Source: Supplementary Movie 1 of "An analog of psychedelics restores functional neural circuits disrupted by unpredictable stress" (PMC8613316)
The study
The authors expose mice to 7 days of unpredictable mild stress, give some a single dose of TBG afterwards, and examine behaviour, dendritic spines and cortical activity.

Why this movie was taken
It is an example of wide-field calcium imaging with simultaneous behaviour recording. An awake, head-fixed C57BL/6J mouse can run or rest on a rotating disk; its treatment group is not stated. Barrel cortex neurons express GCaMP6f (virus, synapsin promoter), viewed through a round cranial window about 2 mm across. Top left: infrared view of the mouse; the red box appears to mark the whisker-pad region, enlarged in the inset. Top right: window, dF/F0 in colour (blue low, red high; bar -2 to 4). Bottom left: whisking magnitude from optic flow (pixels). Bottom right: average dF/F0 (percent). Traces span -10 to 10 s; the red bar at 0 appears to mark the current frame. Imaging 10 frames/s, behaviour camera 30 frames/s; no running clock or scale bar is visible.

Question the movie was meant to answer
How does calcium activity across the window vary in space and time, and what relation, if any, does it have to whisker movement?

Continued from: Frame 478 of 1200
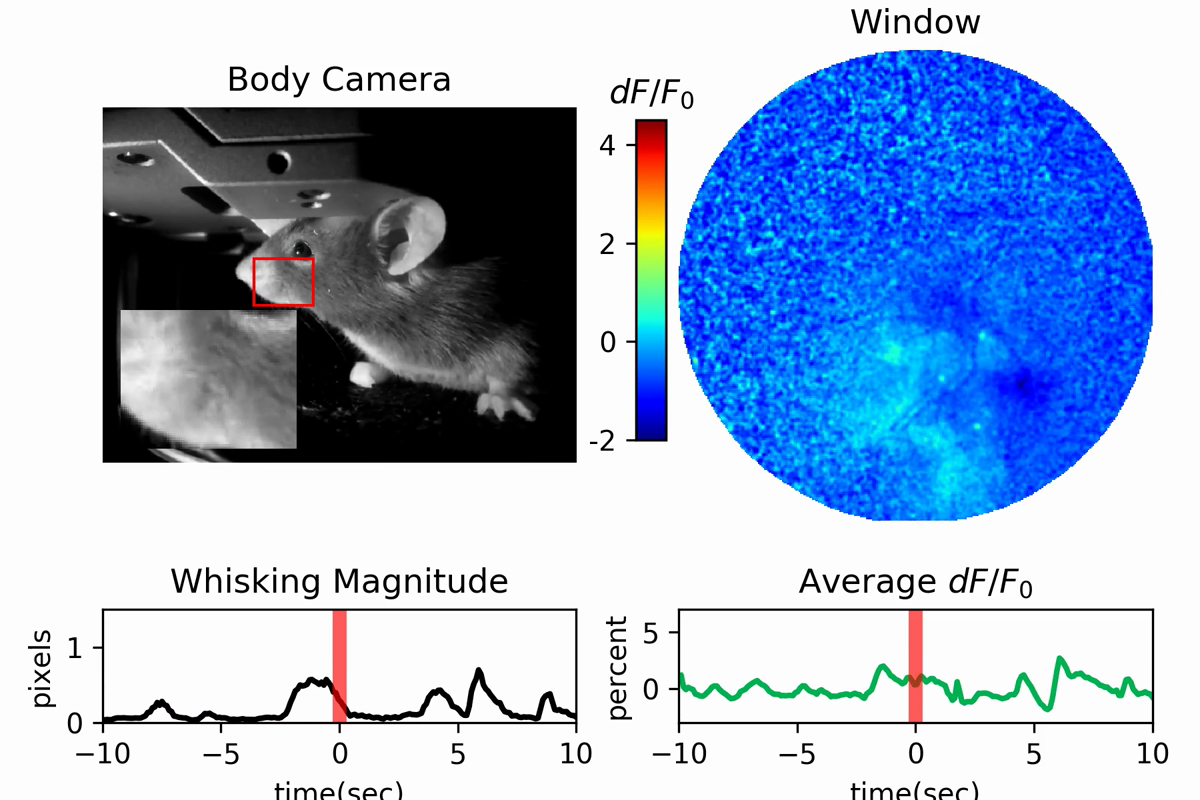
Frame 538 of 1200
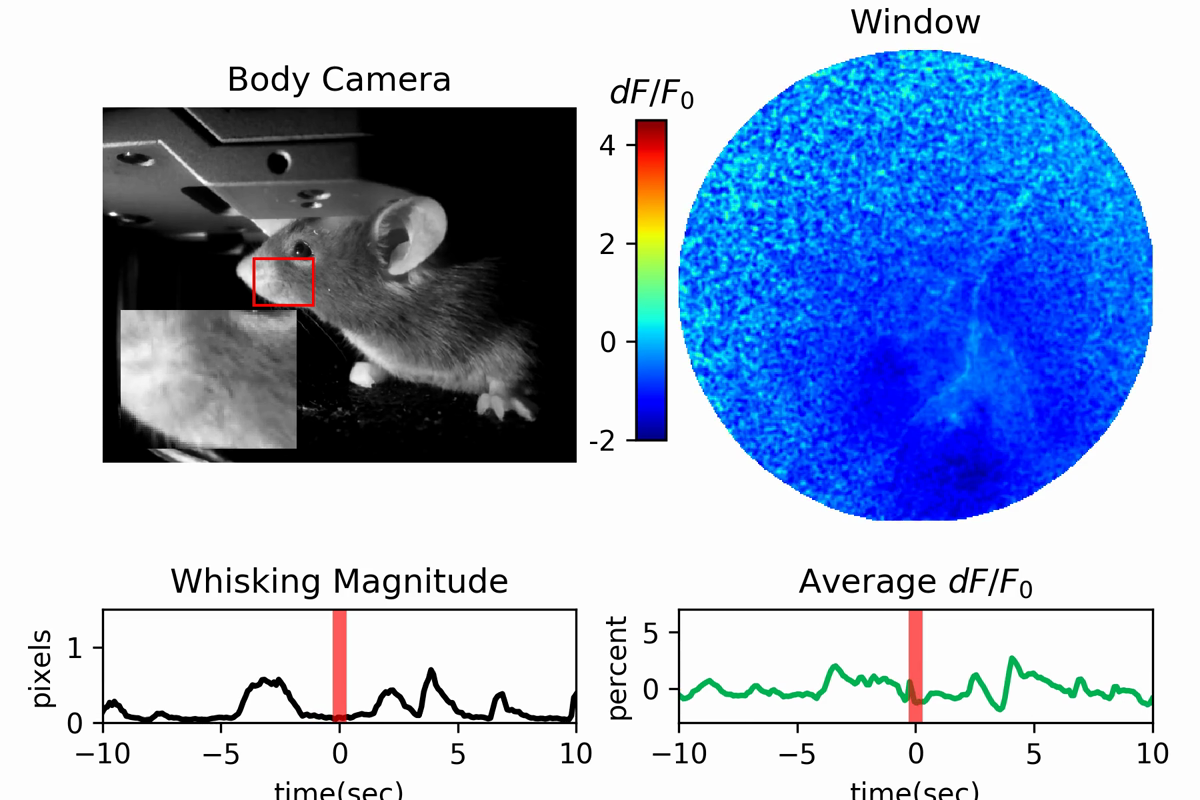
Barrel cortex neurons fire again along the lower edge as whisking stops, fall low, flash once more, and then settle in a shared low state. The lower-edge and opposite-flank groups, which seemed to be waning, flare to about 1 within about 0.3 s, as whisking reaches baseline. The activity contracts to the lower edge, then passes weakly to the centre and side flank before these fade too and the mean drops to nearly -1%. About 1.7 s in, a broad lower-edge band brightens for a single calcium sample with the whiskers still, lifting the mean only back to about zero; a slight ear movement follows it. Within 0.3 s it has collapsed and the mean reaches about -1.1%.

Synchronous firing ending in collective silence would fit this speed and a fast indicator; recurrent excitation cut short by inhibition or synaptic fatigue is a plausible cause. Rising blood volume after the bout could deepen the trough, but is probably too slow to make the brief flash. The vessels now look bright against dimmed tissue, the reverse of the earlier contrast, supporting a neuronal signal falling around them, though motion may contribute.

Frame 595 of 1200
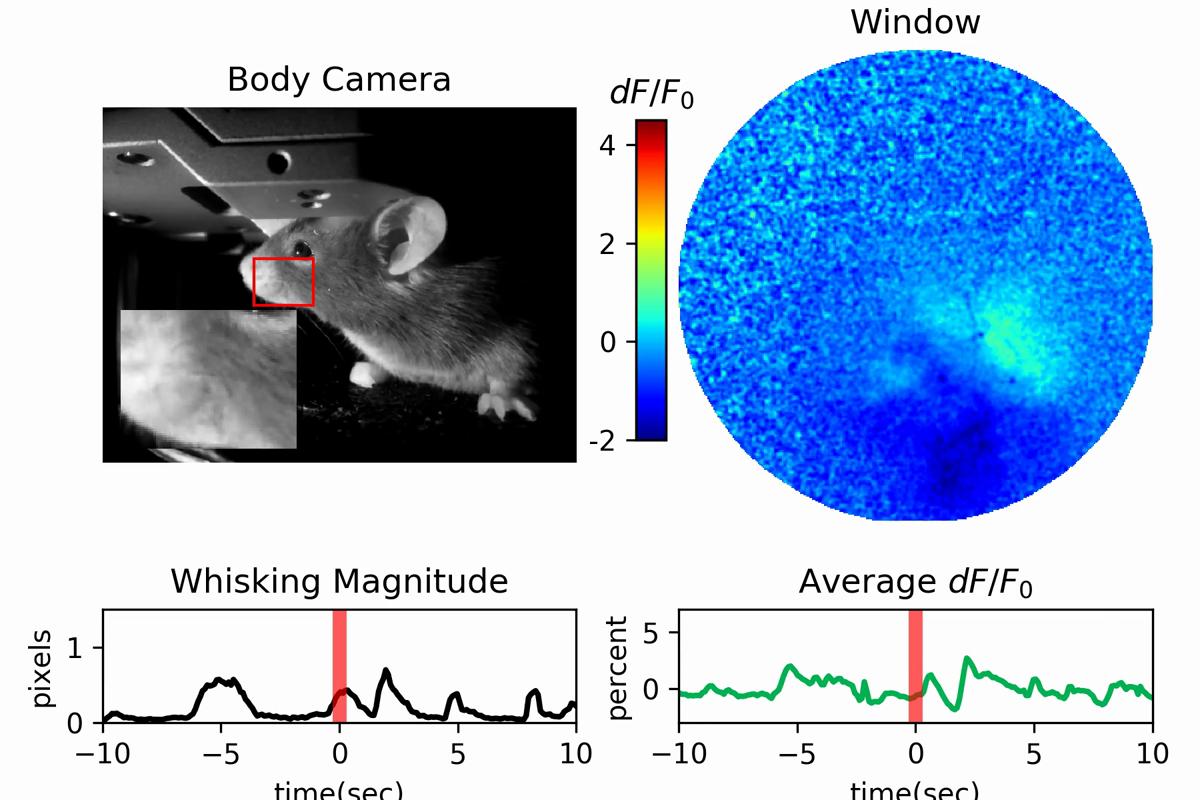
Barrel cortex neurons recover from the shared low state before whisking resumes, then split into opposing groups as a new bout begins. After about 0.6 s, with the whiskers still, a patch near the centre rises weakly and fades, so this partial recovery again needs no whisking. Over the last 0.4 s, as the whisker pad starts to move, a band on the side flank lights up at about the same moment and reaches about 1.2 above its usual level, while the lower edge sinks toward -2. The paws barely shift, so whisker feedback through thalamus or arousal is a likelier trigger than a large body movement.

The lower-edge group had partly recovered before falling again, so leftover fatigue from its bursts is an incomplete explanation; lateral inhibition or withdrawn input probably contributes. The side band with a low lower region resembles the earlier small bout and the start of the plateau bout, suggesting that the circuit favours this arrangement.

Opposing changes keep the mean slightly below zero despite the strong side group, so local activation here precedes any window-wide rise.

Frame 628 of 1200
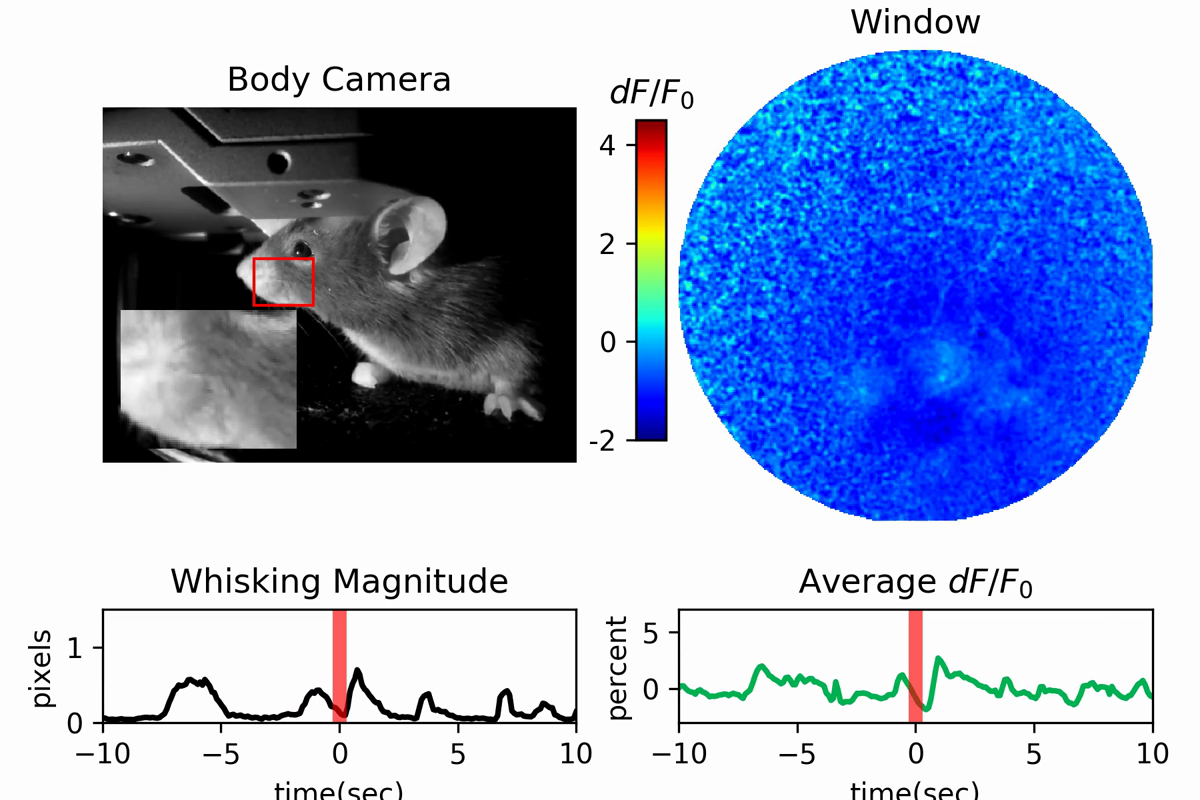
Barrel cortex neurons pass activity around the lower side of the window during this bout, then most begin to fall toward another shared low state. As whisking nears its peak and the trunk and paws shift slightly, the side band fades within about 0.2 s. By about 0.4 s the lower-edge group has swung from near -2 to about 1, forming an arc along the rim while the tissue inside it stays low. The arc broadens toward the side flank, leaves a patch there, and weakens toward the centre. Such a fast reversal argues further against fatigue holding the lower edge down; release from inhibition or renewed input is more likely.

The mean peaks just above 1% with the arc, after the original side band has faded, so that peak largely reports a different group. The window then dims broadly, and the mean has reached about -0.6% and is still falling as the whisker pad comes to rest. Collective silence probably dominates this drop, although rising blood volume may deepen it.

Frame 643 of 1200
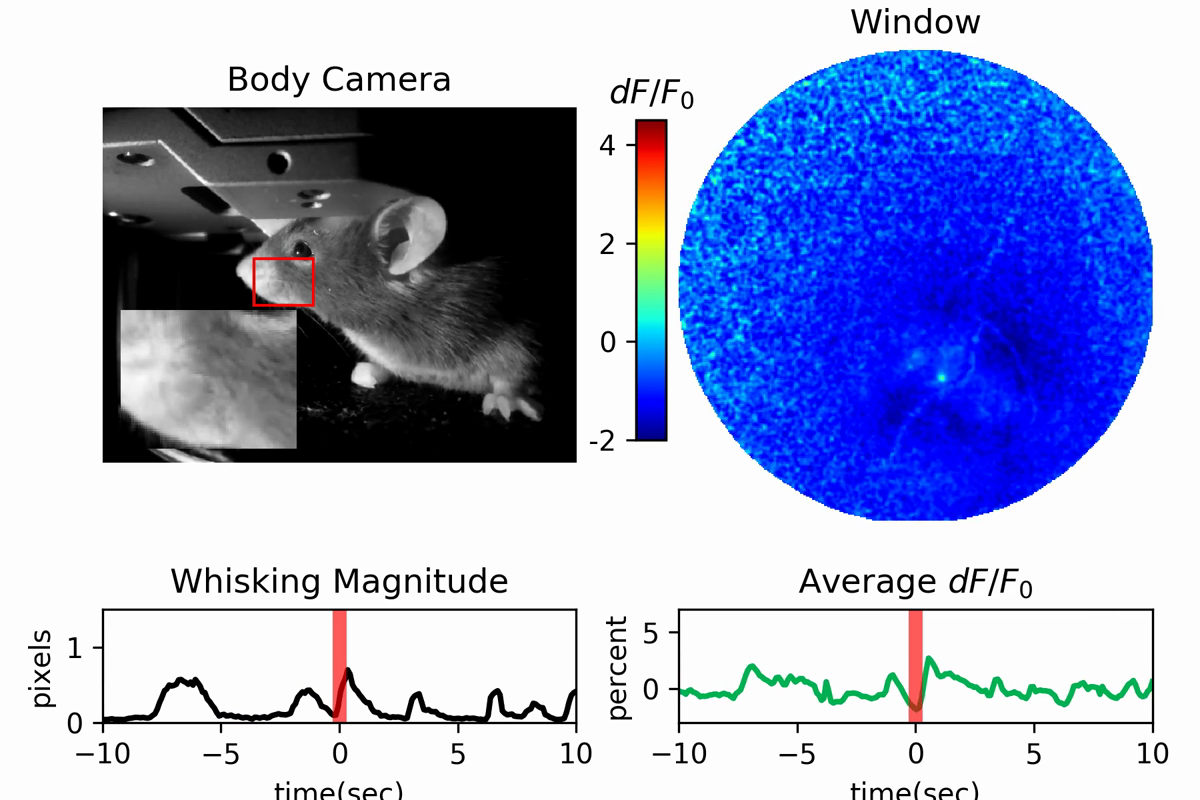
Barrel cortex neurons sink to the lowest shared state so far while the mouse is still. Over about 0.5 s, the patch left on the lower side flank disappears and the central patch shrinks, while the upper side flank, which led the last bout, falls to about -1.9 and becomes the lowest site. Window-mean dF/F0 bottoms near -1.8%. The plotted whisking trace has already turned upward, but it is smoothed and anticipates the movement: the whisker pad and body are motionless in the video. This trough therefore belongs to the pause between bouts and gives no evidence that cortical calcium lags movement onset. Withdrawn arousal or input after the last bout, or collective silence following its activity, are plausible causes. Weakly expressing tissue dims a little too, so scattered light or a change in blood absorption could deepen the trough.

Within the remaining central patch, a spot of about 0.04 mm stands out, reaching nearly 1 while its surroundings fall, so it is more than a relic of dimming. A few strongly expressing neurons are probably still active, but bright vessel outlines leave motion possible.

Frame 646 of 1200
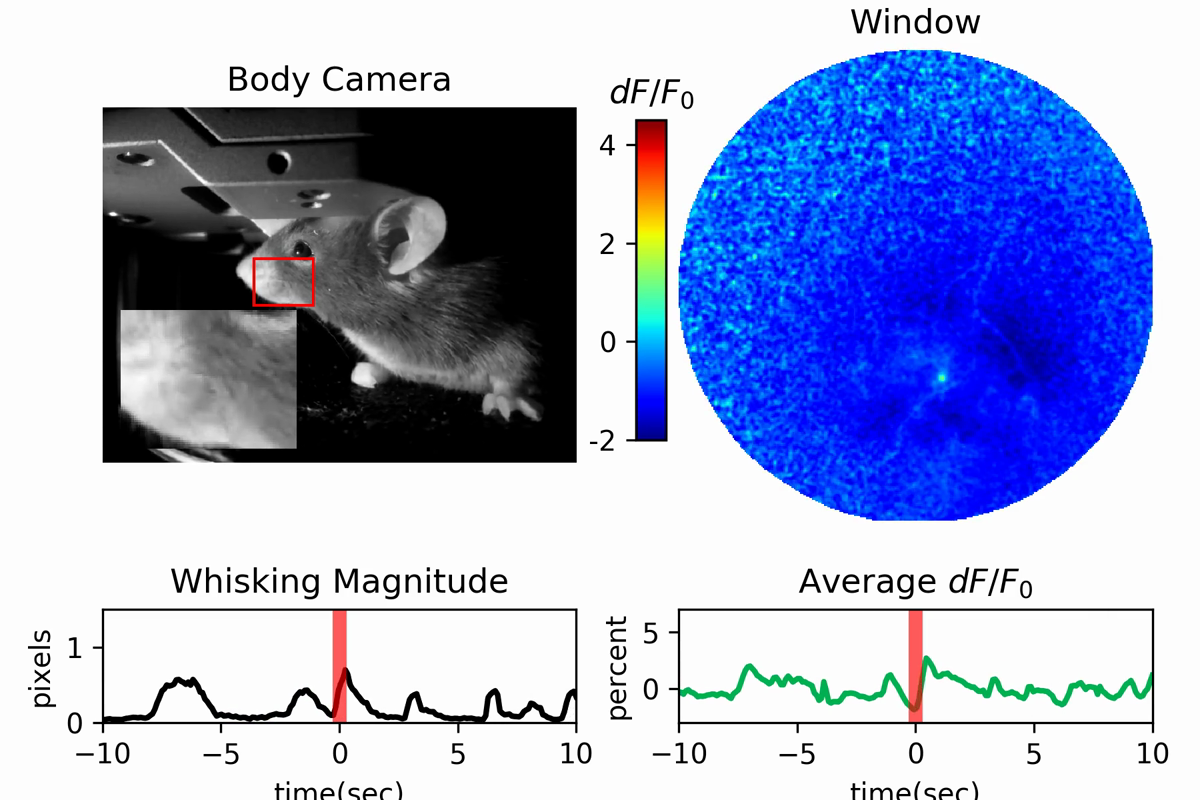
Barrel cortex neurons remain in the shared low state on the brink of the next movement. Only about 0.1 s has passed, roughly one calcium sample. The plotted whisking trace is climbing steeply, but in the video the body has not yet moved and the whisker pad is at most just starting, so the low calcium is not a delayed response to whisking. Window-mean dF/F0 is turning up from its trough, and the side flank stays lowest. At 10 frames/s, any cortical change leading or following movement by less than about 0.1 s would be missed.

The tiny central spot persists and brightens slightly while the patch around it changes little, so it is not single-sample noise. That favours a few active, strongly expressing neurons, although vessel outlines beside it have shifted, so motion remains possible. Tissue at the lower edge lifts faintly, but this is close to the flicker.

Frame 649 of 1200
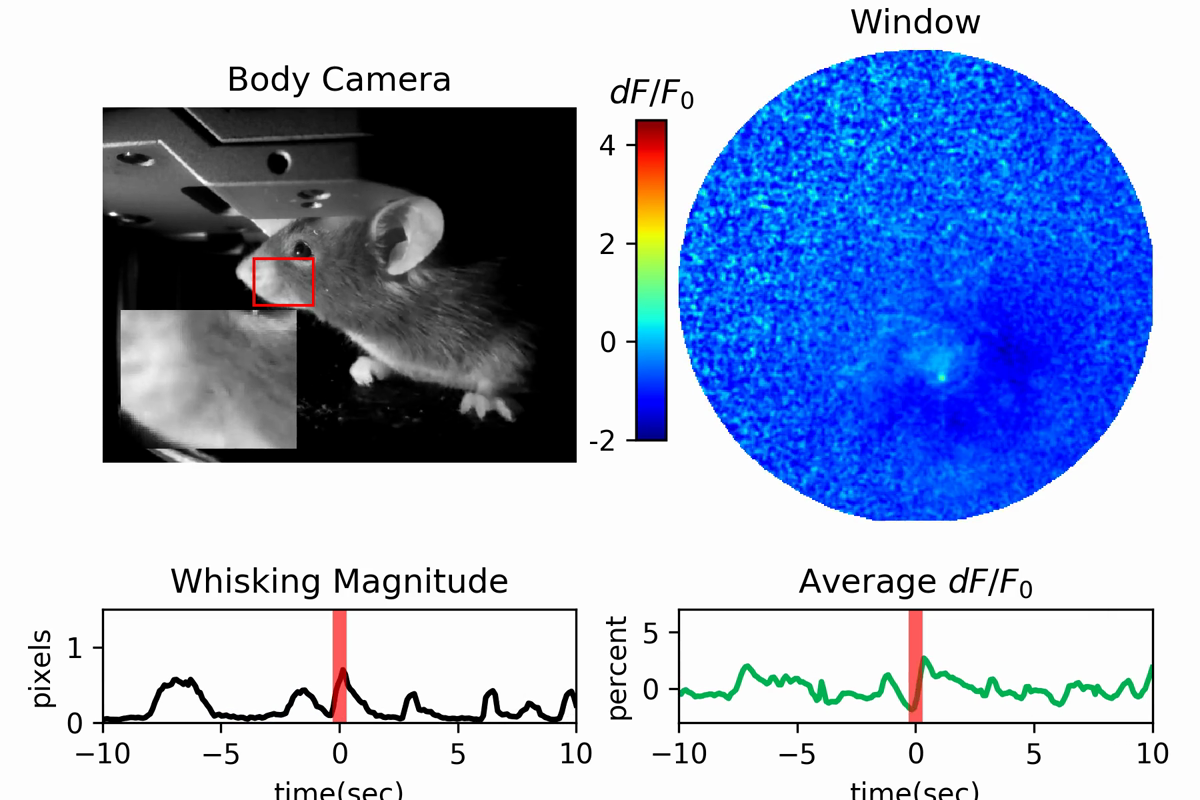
Barrel cortex neurons begin to leave the shared low state just as the mouse starts to move. The whisker pad, trunk, ear and paws all jerk within about 0.1 s, and within the same calcium update much of the window lifts slightly. The weak central patch becomes a compact focus near 0, about 0.2 to 0.3 mm across, and is now the strongest site. The lower edge also rises, while the side flank lifts less and remains lowest. A broad rise with one local leader would fit arousal-linked input across the window plus stronger whisker or recurrent drive to the central group.

Whiskers and body move together, so posture and touch signals cannot be separated from whisker feedback here, and the 10 frames/s calcium sampling cannot say whether cortex or movement came first. The tiny spot inside the focus changes little as its surroundings brighten, suggesting wider recruitment rather than those few neurons simply becoming more active. Vessel outlines fade at the same moment, so brain motion may contribute. Window-mean dF/F0 is still negative but climbing steeply.

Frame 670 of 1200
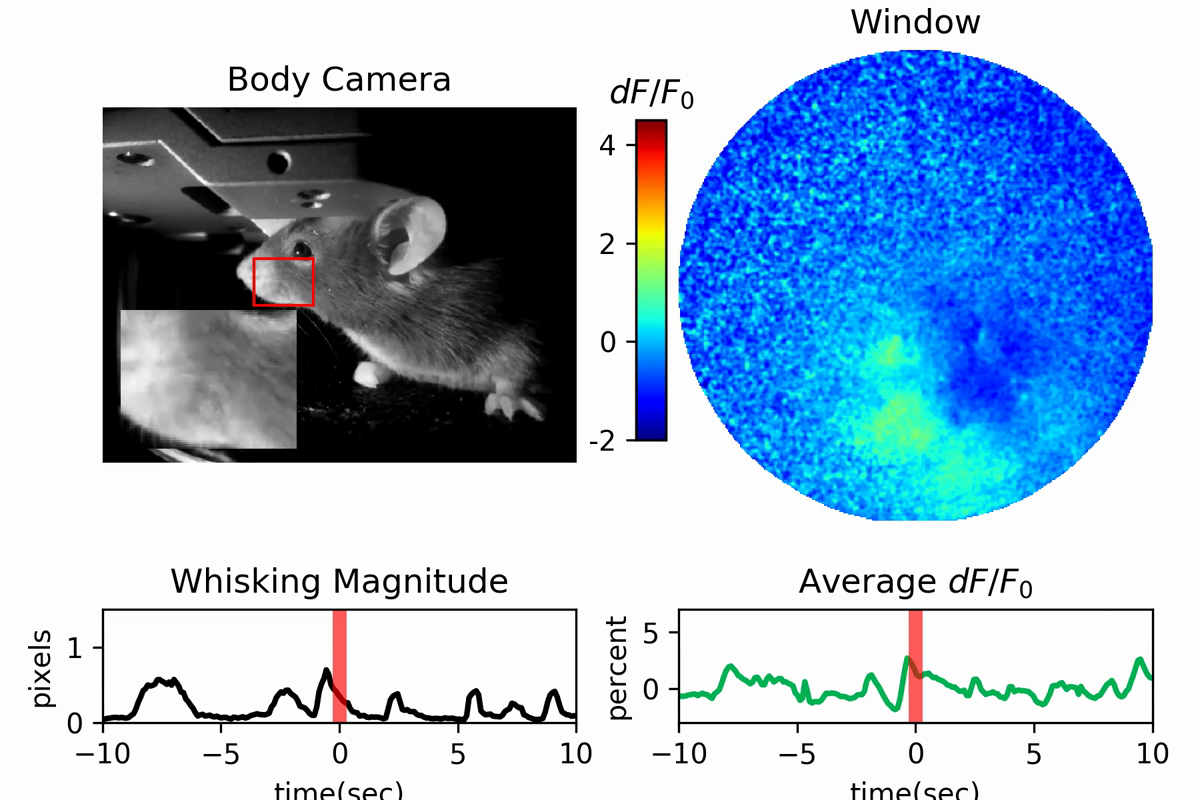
Barrel cortex neurons break out of the shared low state in one rapid recruitment, then narrow to a few local groups. Within about 0.15 s of the first lift, nearly the whole expressing area brightens. The central focus leads for one sample, the lower edge then overtakes it, and a group spanning the focus and the opposite flank soon reaches nearly 2. The focus may thus be an early site of recruitment, though one event does not show that it drove the rest. The side flank rises as well, from far below to about its usual level, so it is out of step with its neighbours rather than held at the trough; local inhibition or weaker input within a broad drive could explain this, probably arousal combined with whisker and body feedback.

Mean dF/F0 peaks near 2.6% about 0.4 to 0.5 s after movement onset, then falls toward 1% as the shared rise fades and the lower group splits into two weaker foci. Its speed favours neuronal calcium over blood volume, although vessels darken temporarily against the brightened tissue. The whisker pad, trunk and paws are still making smaller movements, so continued movement could support the remaining signal.

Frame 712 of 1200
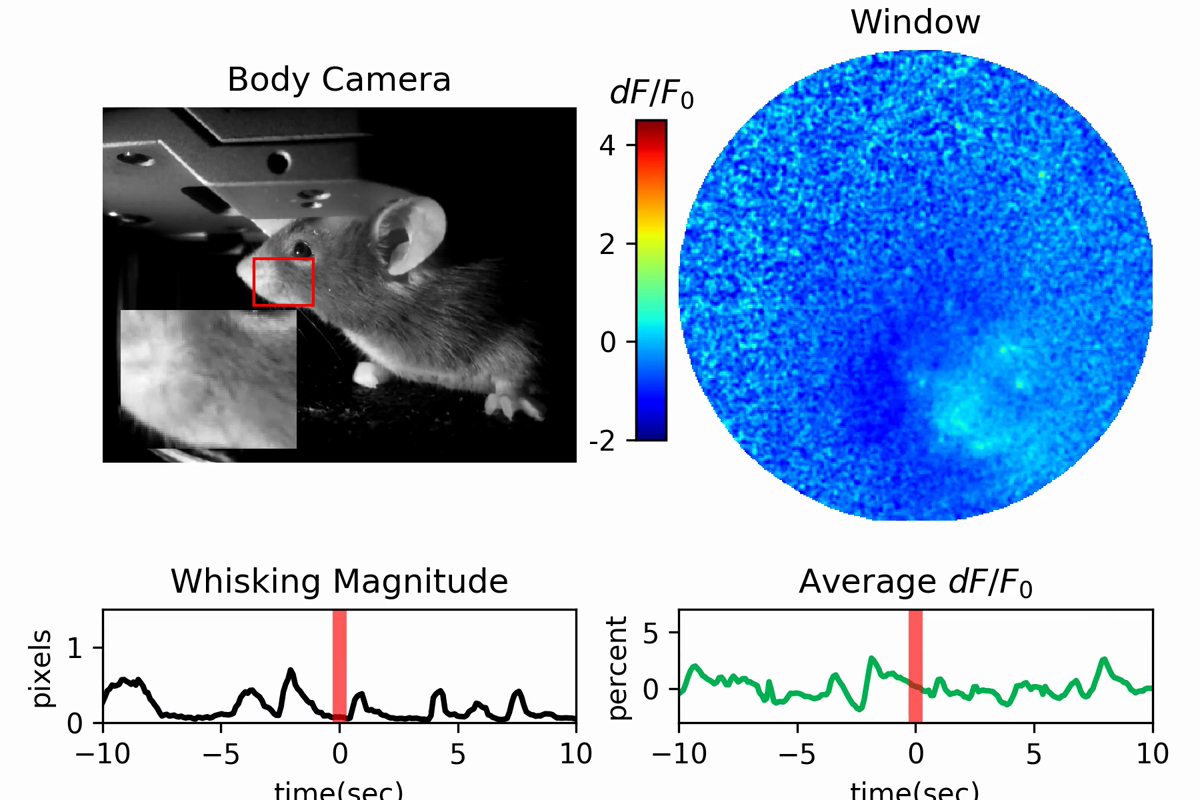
Barrel cortex neurons carry activity around a quiet core as whisking ends, and the side flank, last to join the recruitment, becomes the most active site. Over about 1.4 s, the lower edge strengthens first. By about 0.5 s, foci ring a core that sits near its usual level, with the side flank now part of the ring. The ring then fades on the opposite flank while the side flank strengthens. The lower edge flares once more near 0.9 s, with whisking already almost at baseline, before activity settles on the side flank, the core fills weakly, and the opposite-flank group that was strongest in the recruitment falls well below its usual level.

The late activation shows that missing GCaMP6f was not why the side flank lagged. Spreading excitation, release from lateral inhibition with fatigue in the first group, or shifting thalamic input could each explain the order.

The mean stays near 1% for roughly the first half, then slides toward zero. That tail was therefore a relay between groups rather than one sustained response. The trunk and paws keep shifting for about the first 0.6 s, so movement may support the early part; lingering arousal or recurrent activity probably carries the rest. Several tiny spots stand out on the side flank, perhaps strongly expressing neurons.

